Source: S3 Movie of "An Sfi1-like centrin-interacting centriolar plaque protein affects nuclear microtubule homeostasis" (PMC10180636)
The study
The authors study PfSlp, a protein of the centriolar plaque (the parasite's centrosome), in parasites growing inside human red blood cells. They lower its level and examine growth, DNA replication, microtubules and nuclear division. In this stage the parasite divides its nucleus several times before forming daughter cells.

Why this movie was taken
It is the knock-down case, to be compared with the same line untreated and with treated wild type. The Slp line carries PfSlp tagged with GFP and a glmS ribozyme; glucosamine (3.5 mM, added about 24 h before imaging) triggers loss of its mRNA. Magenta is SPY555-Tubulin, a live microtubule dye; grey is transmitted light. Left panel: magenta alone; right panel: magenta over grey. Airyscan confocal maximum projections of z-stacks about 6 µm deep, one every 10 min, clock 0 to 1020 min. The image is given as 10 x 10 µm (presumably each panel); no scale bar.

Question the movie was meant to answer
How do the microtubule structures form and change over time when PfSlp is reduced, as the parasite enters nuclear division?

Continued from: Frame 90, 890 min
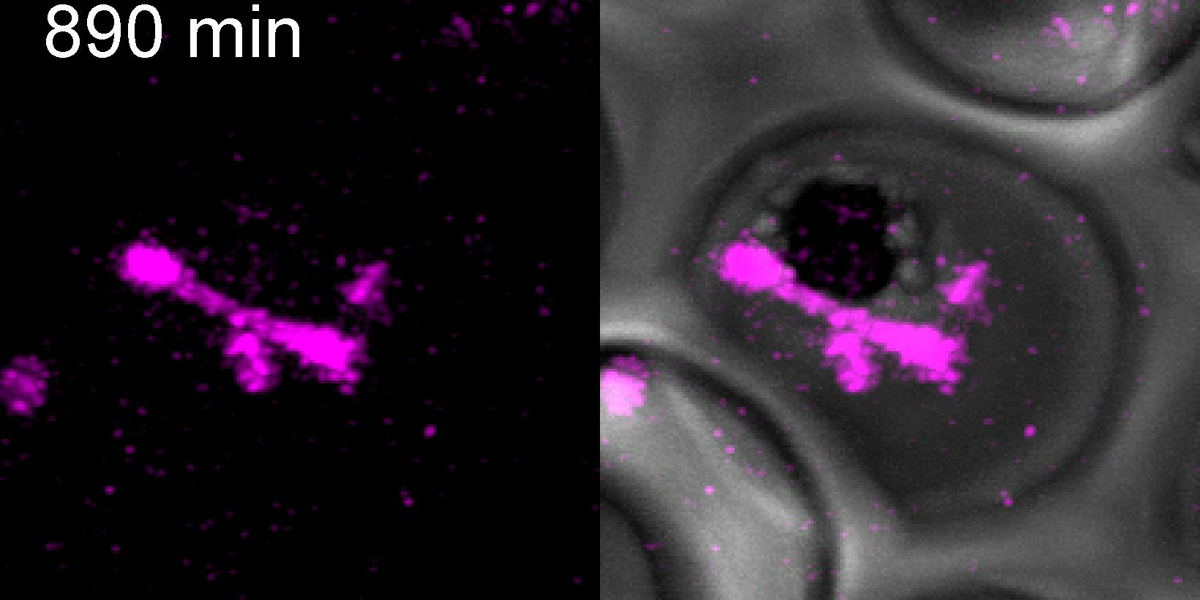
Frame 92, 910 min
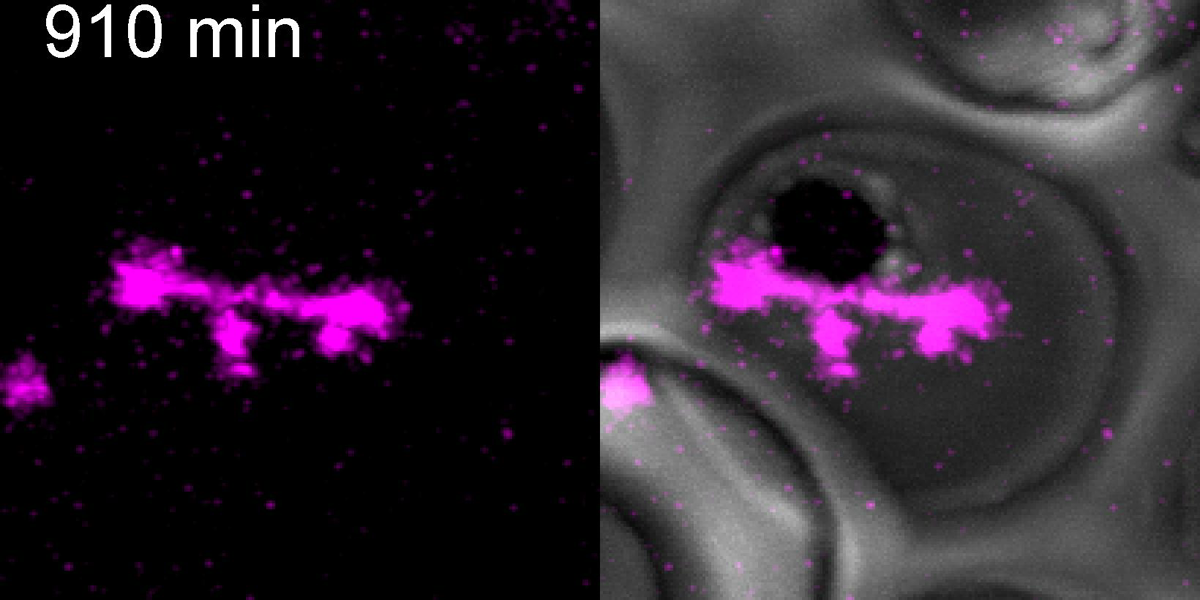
The parasite keeps its middle microtubule branch while both ends of the spindle-like rod grow broader and more ragged. The SPY555-Tubulin branch thins at 900 min and is bright again at 910, still about 1 µm long and close to the rod's middle. Holding that place through three frames favours a lasting attachment or nucleation site, perhaps an extra plaque, over a bundle that splays at random. A branch of a misfolded or bent spindle could look the same.

The separate streak does not last: it becomes diffuse signal against the nearby end at 900 min and is gone by 910, when a rounded lobe sits on that end's other side. It was probably a short-lived or swinging bundle rather than an independent array.

The bright ends are now about 3.4 µm apart, against just over 3.1 at 890 min and 2.8 at 870. Changing tilt could add to any one step, but the increase has run through several swings of the rod, so slow elongation is the better reading. The bridge is weak near the branch yet unbroken. Polymer is therefore accumulating around a spindle that lengthens but has not split, which fits poor microtubule organisation with low PfSlp.

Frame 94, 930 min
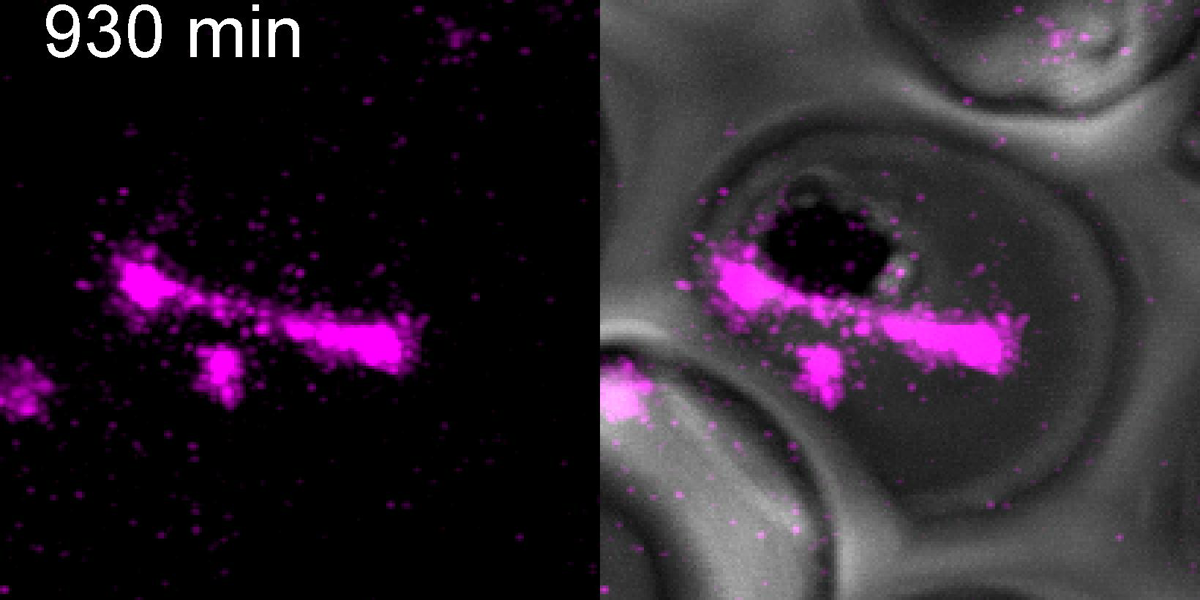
The spindle-like array is losing microtubules from its middle while its ends keep theirs, so it may be starting to separate into two. The SPY555-Tubulin bridge weakens at 920 min and by 930 is a beaded, ill-defined stretch, but never empty. One end remains a compact focus, while the other becomes a tapered bundle about 2 µm long pointing back toward it. The bright ends go from 3.4 µm apart at 910 min to about 3.7 at 920 and 3.9 at 930, continuing the slow elongation. This pattern fits loss of overlapping interpolar microtubules late in spindle extension, but earlier gaps closed again, so a lasting split is not established.

The third mass now stands clear of the rod, by roughly half a micrometre, in both frames and stays bright. That weakens my idea of a branch attached to the rod and favours its own nucleation site, perhaps an extra plaque, or a detached but stable bundle. A small cluster lies just off the compact end at 920 min and is nearly gone by 930, and the lobe on the tapered end goes too. Short bundles therefore still come and go at both ends. Extra microtubules beside a slow spindle still fit low PfSlp; nuclear division remains unshown.

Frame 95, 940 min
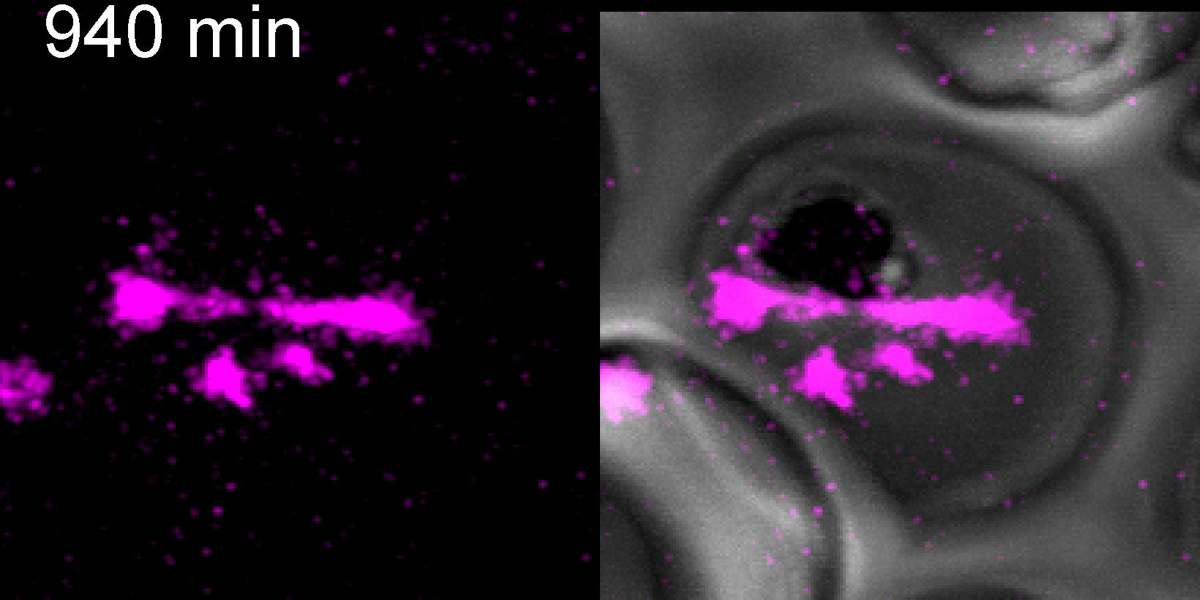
The parasite now has a fourth microtubule mass, so its array is fragmenting or nucleating at more sites while the long spindle stays extended. The new SPY555-Tubulin cluster, about 0.7 µm long, lies in the narrow space beside the tapered bundle, roughly 1.2 µm from the third mass, with only faint signal between them. It may be a bundle shed from that half, where a lobe sat until 920 min, or fresh growth from another plaque. The two could even be ends of a second short spindle, but the streak at 890 min vanished within 20 min, so this one must persist to count. The third mass keeps its place and brightness, which strengthens the case for its own nucleation site.

The spindle's middle remains weak: both halves reach toward each other and leave a narrow dim gap instead of the broad beaded stretch of 930 min, but the midzone as a whole has not regained tubulin. Specks still cross the gap, so this is not a clean break. The ends remain just under 4 µm apart, so elongation has not visibly continued in this step. Extra masses beside an unresolved spindle fit poor microtubule organisation with low PfSlp.

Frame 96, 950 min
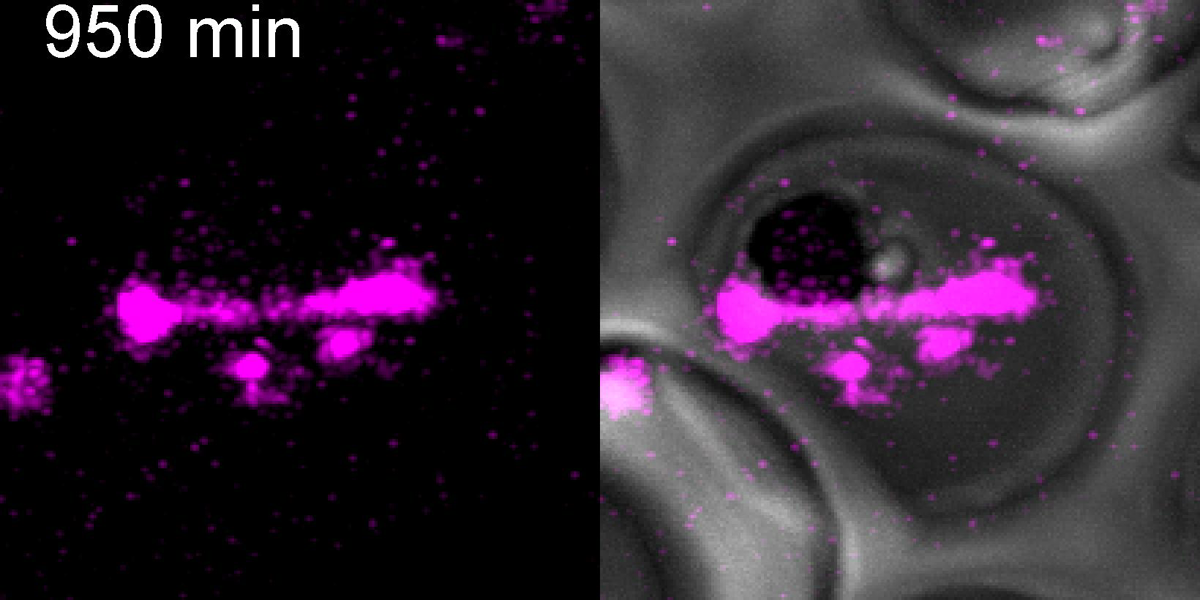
The parasite keeps its fourth microtubule mass, and both side masses are now more compact, so they look more like two organised foci than debris shed from the spindle. The third mass loses much of its width and becomes a tight SPY555-Tubulin focus about 0.4 µm across with a thin tail. The fourth rounds up beside the tapered half. They sit about 1.6 µm apart, up from 1.2, with no clear bridge between them, so a second short spindle is possible but unsupported. Two plaques each holding a short array would also fit, as would detached bundles drawing in. One more frame is little proof of permanence.

The long spindle lengthens at most slightly, its ends about 4 µm apart, while it tilts a little and the hemozoin shifts. Its midzone is thin and beaded with a short dim gap, though it holds somewhat more tubulin than at 940 min, and the bright polymer lies mainly toward the two ends. Overlapping microtubules are therefore sparse but probably still turning over, and a clean split is not established.

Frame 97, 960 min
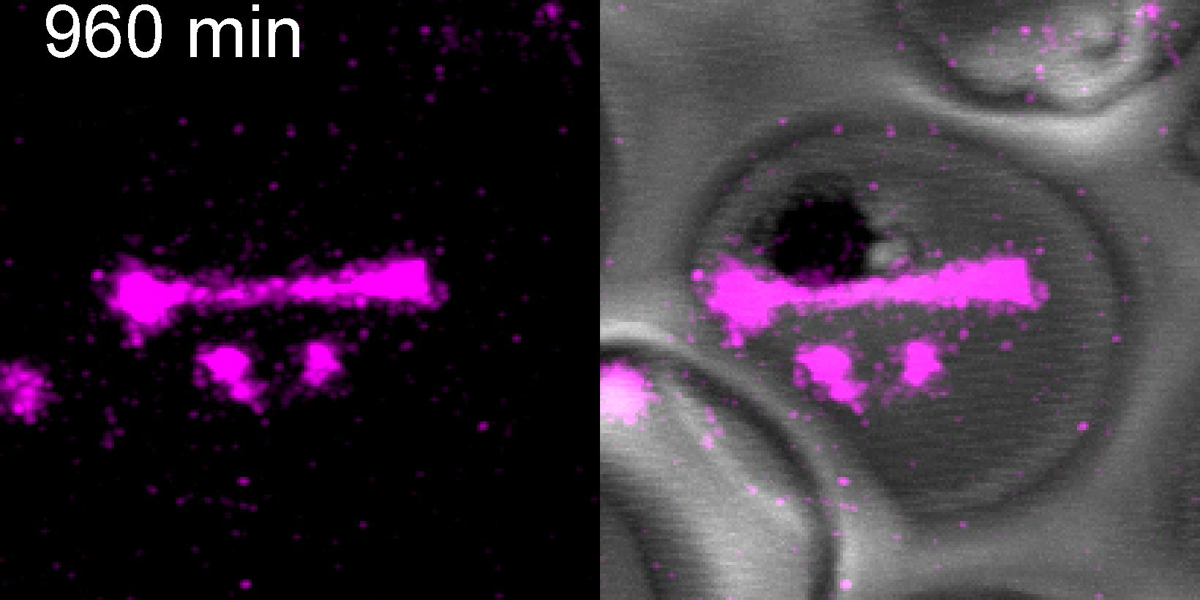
The parasite has restored the bridge of its long spindle, while its two side masses persist as separate foci. SPY555-Tubulin again runs almost continuously between the ends, though thin and beaded toward the compact end, and the other parasite's cluster does not brighten. Overlapping microtubules probably keep turning over in the midzone without being cleared. The bright ends are about 4.2 µm apart, against 3.4 µm at 910 min, so the spindle has gone on lengthening slowly with its bridge intact. In the untreated and treated wild-type controls, the first spindle separates with its ends only about 3 µm apart.

The third mass grows a short projection, and the fourth has moved clear of the tapered half, which weakens the idea that it was still being shed from it. Both shift about 0.4 µm the same way and keep a spacing near 1.5-1.6 µm. Moving together would suit two plaques or poles in one nucleus, but turning of the whole parasite is also possible, and no bridge joins them. Extra foci beside an unresolved spindle remain consistent with low PfSlp; nuclear division is still unshown.

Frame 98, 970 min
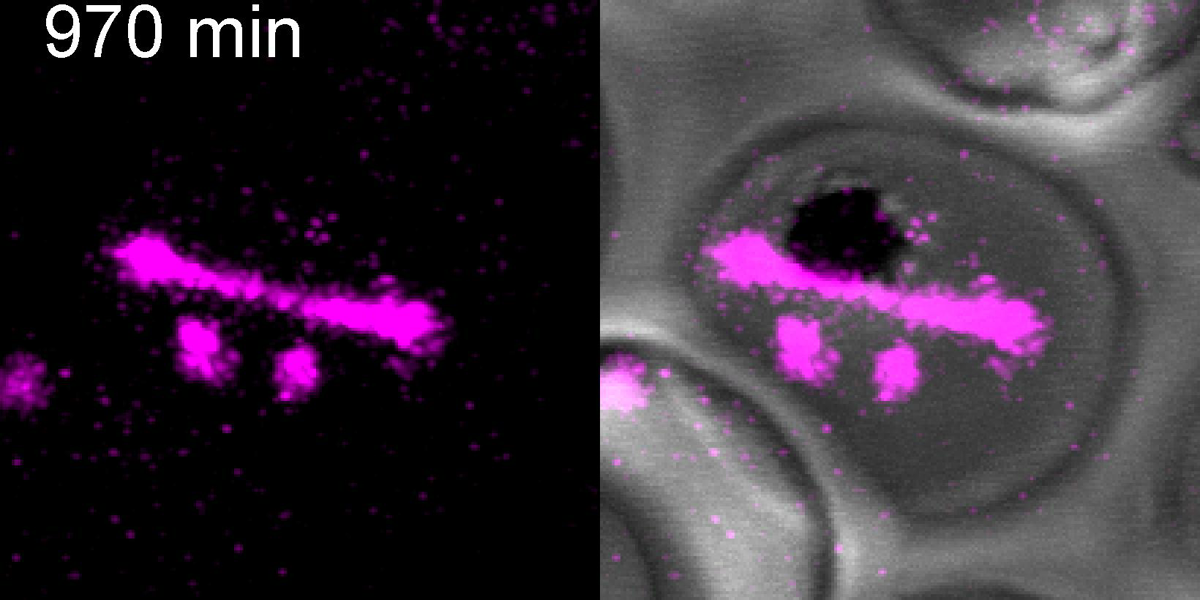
The parasite turns its whole microtubule array as a unit, without splitting the spindle or losing either side mass. The rod swings by about 15°, and the third and fourth masses swing by nearly the same angle around its middle, keeping their distance from it. The hemozoin shifts in roughly the same sense. This favours turning of the whole parasite, or of one nucleus holding all the arrays, and explains the masses' joint movement without their own motor. It does not show whether they share a nucleus.

Both masses now persist as ragged SPY555-Tubulin foci, still about 1.6-1.7 µm apart with no bridge, which strengthens the case for stable sites, perhaps extra plaques, over passing debris.

The rod's bright ends stay about 4.2 µm apart and its bridge is unbroken, so elongation has paused. The end near the hemozoin narrows while the opposite one broadens and frays, probably local microtubule turnover. Disorder with low PfSlp remains plausible; nuclear division is still unshown.

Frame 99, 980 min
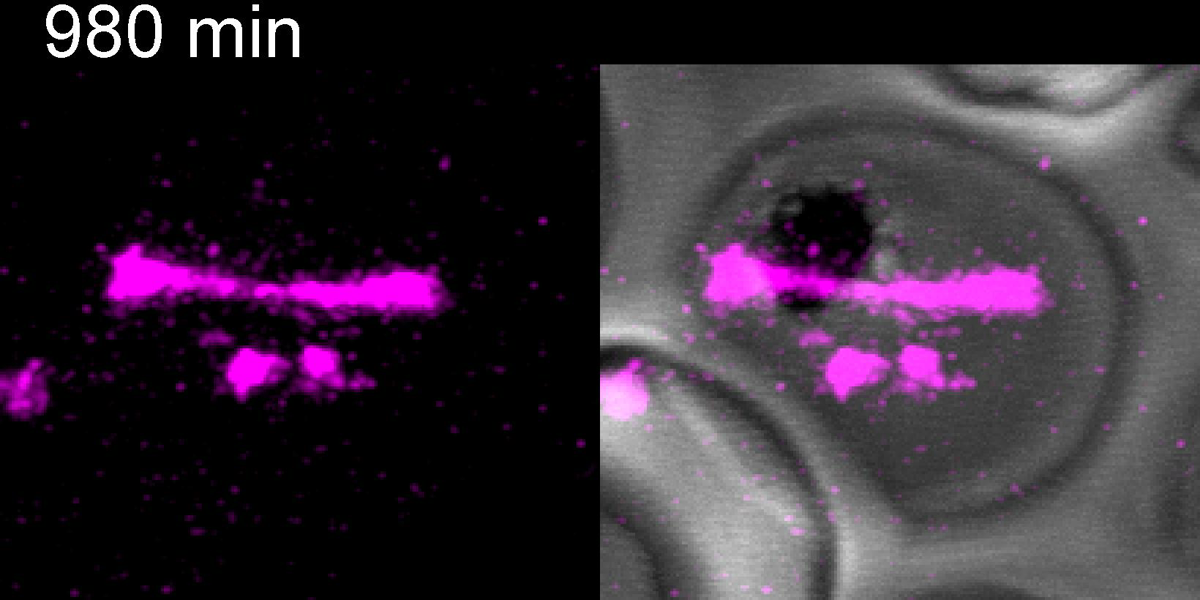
The parasite's two side masses come closer together while its long spindle holds its length, so the arrays no longer turn as one rigid unit. The SPY555-Tubulin foci go from about 1.65 to 1.1 µm apart. The one nearer the hemozoin moves about 0.9 µm along the spindle, the other only 0.4 µm the same way. The spindle swings about 10° and does not shorten, so tilting of the whole parasite cannot explain this. This weakens my 970 min idea that all the arrays sit in one turning body.

The pair may tilt or move on its own, perhaps in a separate nucleus, or loose bundles may be drifting. The foci extend short ragged points, one toward the other mass, but a dim gap remains, so a second spindle is unproven.

The frayed spindle end has tightened again, consistent with local turnover. The bright ends stay roughly 4.3 µm apart, with a thin, beaded but unbroken bridge. Extra foci beside an unresolved spindle still fit low PfSlp; nuclear division remains unshown.

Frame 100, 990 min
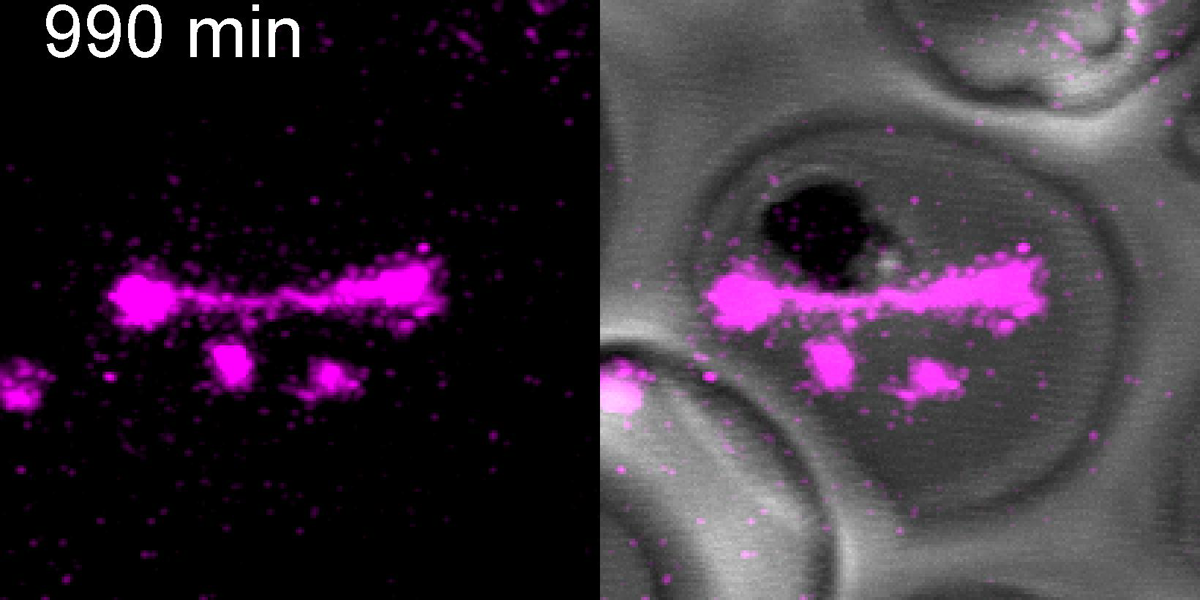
The parasite's two side masses move apart again while the long spindle thins in its middle without breaking. The SPY555-Tubulin foci go from about 1.15 to 1.6 µm apart, close to their spacing at 950-970 min, so the approach at 980 was a brief swing or tilt rather than the start of merging. The line between them turns about 15° one way while the spindle turns slightly the other way. This supports my view that the arrays are not one rigid body, and it would suit a pair in a separate nucleus or two loosely held foci. Ragged points remain, but no bridge joins them.

The spindle's bright polymer gathers toward its two ends, leaving a thin, slightly bent, beaded midzone. Its ends stay about 4.3 µm apart, so it has not elongated further. Overlapping microtubules may be disassembling there, but the thinning at 940 min had reversed by 960. Extra foci beside a persistent spindle still fit low PfSlp; nuclear division remains unshown.

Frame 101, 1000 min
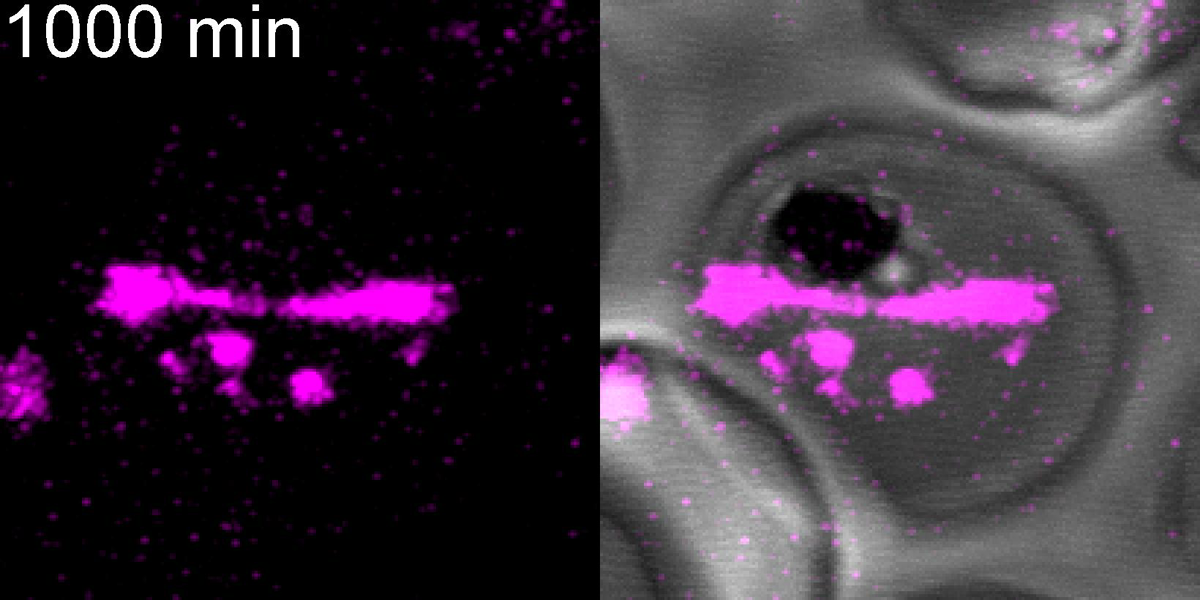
The parasite's long spindle now looks like two tapered microtubule bundles pointing at each other, so its midzone is the weakest link, though not clearly cut. Both halves thicken with SPY555-Tubulin, especially the one farther from the hemozoin, while the thin bridge of 990 min becomes a dim gap of about 0.3 µm. Overlapping microtubules there have probably shortened while polymer built up toward the poles, as expected late in spindle extension. But the bright ends stay about 4.3 µm apart, and earlier gaps, most recently at 940 min, filled again, so separation is not established.

The two side masses persist about 1.5 µm apart, and the one farther from the hemozoin pulls in its ragged points and rounds up, which supports stable sites such as extra plaques. Three small clusters, about 0.3 µm each, appear: two near the other mass and one beside the far spindle end. They are probably shed or newly grown short microtubules, and may be transient. Poor microtubule organisation with low PfSlp remains plausible; nuclear division is unshown.

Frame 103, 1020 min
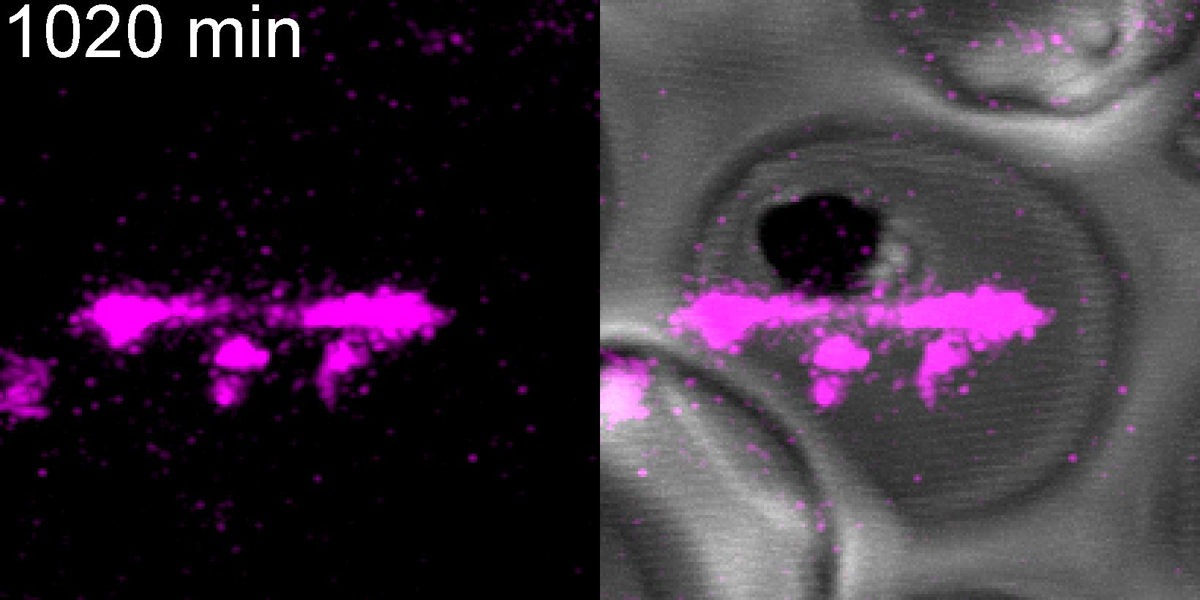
The parasite ends the movie with its long spindle-like array weakened in the middle but still not clearly divided. SPY555-Tubulin stays dense in both halves, while the thin bridge becomes a beaded stretch at 1010 min and a faint, diffuse one about 1 µm long by 1020. Overlapping microtubules have probably been lost there, yet specks still span the gap and the ends remain about 4.4 µm apart, so this is thinning without further elongation.

Both side masses persist, now about 1.6-1.7 µm apart. The one farther from the hemozoin swings toward the spindle and grows a tail of roughly half a micrometre. Of the three small clusters at 1000 min, only one beside the other mass remains, brighter, so most were transient.

More than seven hours after a rod formed, the parasite still has one persistent spindle plus extra foci. The untreated and treated wild-type controls separate their first spindle within about an hour of its loosening and then make many foci as nuclei multiply. With low PfSlp, microtubules evidently nucleate and elongate, but the array does not resolve on time. Each condition here is a single cell, and nuclear division itself needs a DNA marker.

